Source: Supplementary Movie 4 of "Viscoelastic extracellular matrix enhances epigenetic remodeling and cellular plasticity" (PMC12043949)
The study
The authors grow primary fibroblasts from adult mice on alginate gels carrying RGD adhesion peptides. The gels differ in stiffness (2, 10 or 20 kPa) and in whether they are elastic or relax stress slowly or quickly (viscoelastic). The authors ask how these properties affect the nucleus, chromatin and cell reprogramming.

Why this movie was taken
It belongs to a set of time-lapse fluorescence movies, two per gel type, following the nuclear lamina in living fibroblasts on 2 kPa elastic, slow-relaxing and fast-relaxing gels. This one is the second example on the elastic gel, which is covalently crosslinked and shows little stress relaxation. The cells express GFP-tagged wild-type lamin A from a retroviral vector (green), marking the nuclear lamina; no other marker is shown. Single panel, with a printed clock running from 0 to 30 min over 7 frames (about 5 min apart if evenly spaced; the interval is not stated). Scale bar 5 µm.

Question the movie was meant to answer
How do the shape of the nucleus and the lamin A signal behave over time in a fibroblast on a soft elastic gel?

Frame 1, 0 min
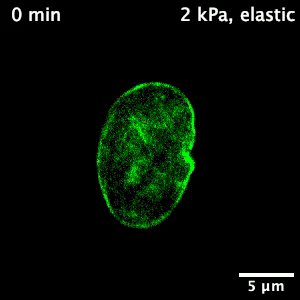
The nuclear lamina is a meshwork of intermediate filaments lining the inner nuclear membrane, and lamin A is the component most closely tied to nuclear stiffness. It anchors heterochromatin on the inside and connects through LINC complexes to actin, microtubules and vimentin on the outside, so forces a fibroblast generates on its RGD adhesions can reach the nucleus. On a soft gel, fibroblasts generally build less actomyosin tension; because this gel is elastic, it should store the cell's pull rather than dissipate it. The movie asks whether the nuclear outline and lamina hold steady under that balance over 30 min.

At the start, this interphase nucleus is a smooth oval of about 13 by 9 µm with a continuous GFP-lamin A rim, so the lamina is assembled and shows no obvious gap. One long side is indented, and lamin A is brightest at this notch and the small bulge beside it, probably because the envelope folds there and stacks lamina in the optical section, though true local enrichment is possible. Fainter lamin A inside, including a short streak and patches, may be shallow wrinkles of the upper or lower envelope, invaginations, or nucleoplasmic lamin. Cytoskeletal pushing or low envelope tension could cause the notch; neither is labelled.

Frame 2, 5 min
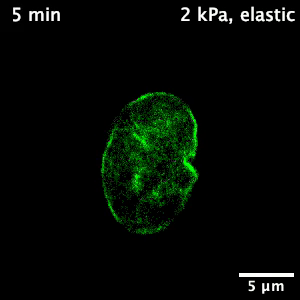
The lamina is folding further inward at the existing notch while the rest of the nucleus nearly keeps its size. The dip in the outer contour deepens from about 0.4 to 0.7 µm, and the lamin A-rich crease, which now reaches about 1.4 µm in from the notch's mouth, sharpens into a cleft with a straight lower wall. Because the change is so local, I'd guess a focused cytoskeletal push, or buckling of a slack envelope, rather than whole-nucleus shrinkage; a slightly different optical plane could also exaggerate it.

The whole nucleus shifts by about 0.8 µm, and the interior streak and patches travel with it in roughly the same arrangement. That persistence argues against freely diffusing nucleoplasmic lamin and favours wrinkles or invaginations of the envelope: by photobleaching in human cells, about 80% of GFP-lamin A at the nuclear edge was immobile over the experiment (PMC539277).

Lamin A also fades along the shoulder opposite the notch, which looks flattened, and along the flank below the notch. With the whole signal dimmer, tilt, focus or bleaching probably explains this, so it is not evidence of lamina rupture.

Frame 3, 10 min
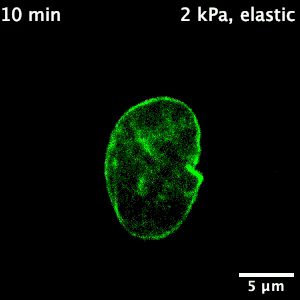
The lamina holds its shape over this interval, and the notch persists as a stable fold. The nucleus stays about 13 by 9 µm while moving roughly half a micrometre, and the cleft travels with it at about the same depth. Its lamin A-rich lower wall now juts out more steeply from the flank and ends in a sharper corner. A crease lasting 10 min fits either a sustained local push or a slack envelope that has buckled and stayed folded.

The nucleus is also turning slightly: since the start its long axis has rotated by about 2 to 4 degrees, with the pole below the notch swinging toward the notched side. Interior features and outline turn the same way, so this is rotation of the nucleus and not just a reshaped edge, perhaps under an off-centre cytoskeletal pull.

The rim is again continuous, including the shoulder and lower flank that had faded, and the shoulder is rounded. That recovery supports a focus or tilt change at 5 min and shows bleaching was not the main cause, so the overall brightening need not mean new lamin A assembly.

The streak, now about 3 µm long, and the main patch again move with the nucleus, consistent with envelope wrinkles. A fainter inner band along the flank opposite the notch could be a sloping or shallowly folded envelope.

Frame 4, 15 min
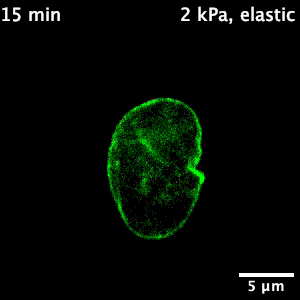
The nucleus nearly keeps its size and the notch persists, but the lamina around the notch is remodelling slightly. The flank just above, nearly straight at 10 min, now has a shallow undulation and a small rounded lip that slopes into the cleft. Fine waviness beside a lasting crease fits a locally slack envelope somewhat better than one under uniform tension, though a local push could still be holding the fold. The nucleus moves only about 0.2 µm and turns about a further degree in the same direction.

The interior streak is steady at about 3 µm. Its line runs past the cleft, 2 µm or more toward the pole below, so nothing here shows that streak and notch are one fold. It is probably a separate shallow groove on the upper or lower surface. In mouse 3T3 fibroblasts, such grooves can align with vimentin bundles (PMC7590159), but vimentin is not labelled here.

Interior lamin A dims, most of all toward the pole below the notch, where the signal roughly halves while the rim there drops less. Such an uneven loss points to the nucleus tilting, or the section leaving the top or bottom envelope at that end, more than to lamin A being lost. The rim remains continuous, so there is no sign of rupture.

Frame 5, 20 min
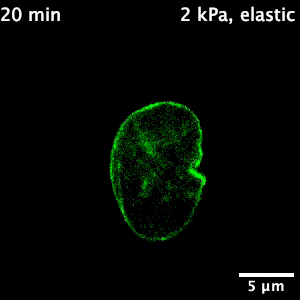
The lamina keeps its overall form, and the fold at the notch is now a 20-min-old feature, if anything slightly deeper, with an outer dip of about 0.8 µm. The nucleus drifts about 0.3 µm with its cleft. It loses no more than about 0.2 µm in length or width over this interval, but small losses have added up: its section has about 8% less area than at 0 min. That could be slow narrowing of the nucleus or a changing section through it. The flank above the notch stays wavy: its shallow dip and the rounded lip are slightly clearer, and the shoulder above is a little more angular. Waviness lasting two frames makes local envelope slack more likely than a focus artefact, though an unlabelled cytoskeletal push could still hold the cleft.

The interior streak dims and blurs but keeps nearly its length, and the end of the nucleus below the notch is now almost free of interior lamin A, continuing the uneven clearing seen at 15 min. Opposite the notch, an inner lamin A band runs parallel to the rim, about 0.6 µm inside it, more distinctly than before, fitting a shallow fold or sloping envelope. The rim thins on the lower flank but remains traceable, giving no evidence of rupture.

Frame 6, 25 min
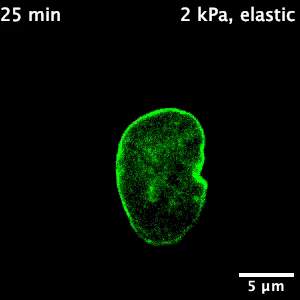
The fold has begun to open. The dip in the outer contour becomes shallower, from about 0.8 to 0.5 µm, and the lamin A-rich crease retreats slightly, from about 1.5 to 1.3 µm. The rounded lip and shallow undulation above the notch have smoothed into a continuous slope, and the corner below is blunter. Slight local tightening of the envelope or an easing cytoskeletal push could do this. A different optical plane could also hide the fine waviness, so that waviness is weaker evidence for slack than I suggested.

The nucleus becomes narrower: its section loses about 0.4 µm of width but only about 0.1 µm of length, and its area is now about 11% below the start. The brighter, thicker rim would make the outline look larger, not smaller, so brightness does not explain the loss. In MDCK cells, blocking actomyosin contractility relaxed lamin A/C and reduced the nuclear cross-section (PMC10313699), so falling tension is one possible cause here, but a nucleus tilting through the section fits as well. The nucleus drifts about 0.6 µm and keeps turning slowly the same way.

The inner band opposite the notch has merged with the thick rim, and the upper streak has become diffuse. The lower patch persists and moves with the nucleus. Lamin A brightens along most of the rim and inside, too abruptly to infer new assembly, and the fainter lower pole remains enclosed, with no sign of rupture.

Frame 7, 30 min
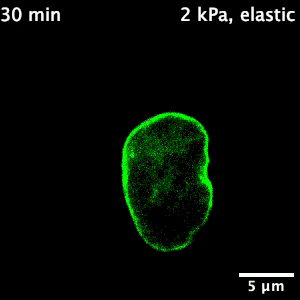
The fold at the notch keeps opening. Its outer contour goes from about 0.5 to 0.4 µm deep, roughly as shallow as at the start, and the corner below has rounded into the flank. A lamin A-rich wedge still reaches about 1 µm inward, so the fold has not disappeared. Easing of a local push or tightening of the envelope would fit, continuing the smoothing at 25 min, but interior lamin A also dims as the lower rim clears, suggesting a different optical plane.

The nucleus drifts about 0.6 µm and makes its largest turn, about 3 degrees, again carrying the lower pole toward the notched side. Its length and width barely change from 25 min, so the narrowing has paused and not reversed: the section keeps about 10% less area than at 0 min. Real narrowing and a changed section through a tilting nucleus remain equally possible. The rim on the shoulder and on the flank opposite the notch is brighter and thicker still, as a sloping or stacked envelope would look. The shoulder flattens, and a faint new dip about 0.4 µm deep appears near the lower pole, seen in only one frame.

Over 30 min, the lamina keeps a closed outline and an overall oval shape while the nucleus travels about 3 µm and rotates by roughly 8 to 11 degrees. Remodelling is modest and mostly local, with no visible rupture.

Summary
Lamin A forms a stiff but bendable meshwork under the nuclear envelope. LINC complexes link it to the cytoskeleton, so forces from the cell can indent it. Here it behaves as a closed shell with one long-lived fold. At 0 min the nucleus is an oval of about 13 by 9 µm, notched on one long side. The outer dip deepens from about 0.4 to 0.7 µm by 5 min, holds and reaches about 0.8 µm at 20 min, with slight waviness beside it at 15 and 20 min. It then opens, to about 0.5 µm at 25 min and 0.4 µm at 30 min, leaving a lamin A-rich wedge. Local envelope slack or a cytoskeletal push could hold such a fold; neither was measured. Meanwhile the nucleus moves about 3 µm, its long axis turns by roughly 8 to 11 degrees, and its section loses about 10% of its area, mostly by 25 min. Lamin A brightness rises and falls, and interior signal clears first from the end below the notch, probably largely through tilt or focus. No rupture is visible.

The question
The movie answers partly. For this nucleus, the overall oval shape and enclosing lamin A rim persist for 30 min, as comparing 0, 15 and 30 min shows. Shape is not static: the cleft sharpens between 0 and 10 min and opens between 20 and 30 min, and the section narrows. The lamin A signal stays mainly peripheral, but its intensity cannot be read as lamin A amount, because a single optical section changes with focus and tilt. In the companion elastic movie the nucleus also stays oval and loses a fold, with its area steady within about 3%, while nuclei on the slow-relaxing gel carry much larger folds. With only a cell or two per gel and no cytoskeletal marker, these movies alone cannot show that low stiffness or elasticity causes the difference.

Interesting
The nucleus rotates as it travels, toward the notched side and lower pole, and its inner landmarks turn with the outline. Off-centre cytoskeletal forces or cell migration could do both. Stage or gel drift could explain the travel, but simple sideways drift could not explain the turn. Nuclei in most of the companion movies turn too, so it is not special to the elastic gel. Beads in the gel and a cell-outline marker would separate these.

The section shrinks by about 10% without losing its oval shape, even as the rim brightens. A real volume loss, a rounder and taller nucleus, or tilt would all fit. Confidence in the cause is low. Z-stacks would tell them apart.

The fold lasts at least 20 min, then opens partly. Fibroblast nuclei can carry more lamina than their volume needs, stored as folds that smooth out as cells spread (PMC10308086), and myoblasts on 2 kPa gels had wrinkled nuclei about twice as often as on stiff gels (PMC11033523). Envelope slack is therefore plausible, but a local load could equally have eased. I am moderately sure it persisted, less sure it opened. Three-dimensional imaging with actin, microtubule and vimentin labels, plus acute inhibition, would test the cause; varying GFP-lamin A expression would check for an overexpression effect.

The rim on the lower flank is thin at 20 and 25 min, and a new dip appears near the lower pole at 30 min. A lamin A-poor patch might bend more easily, but the dip is in one frame and a sloping envelope also looks thin. A lamin B1 or membrane marker, followed past 30 min, would test this.

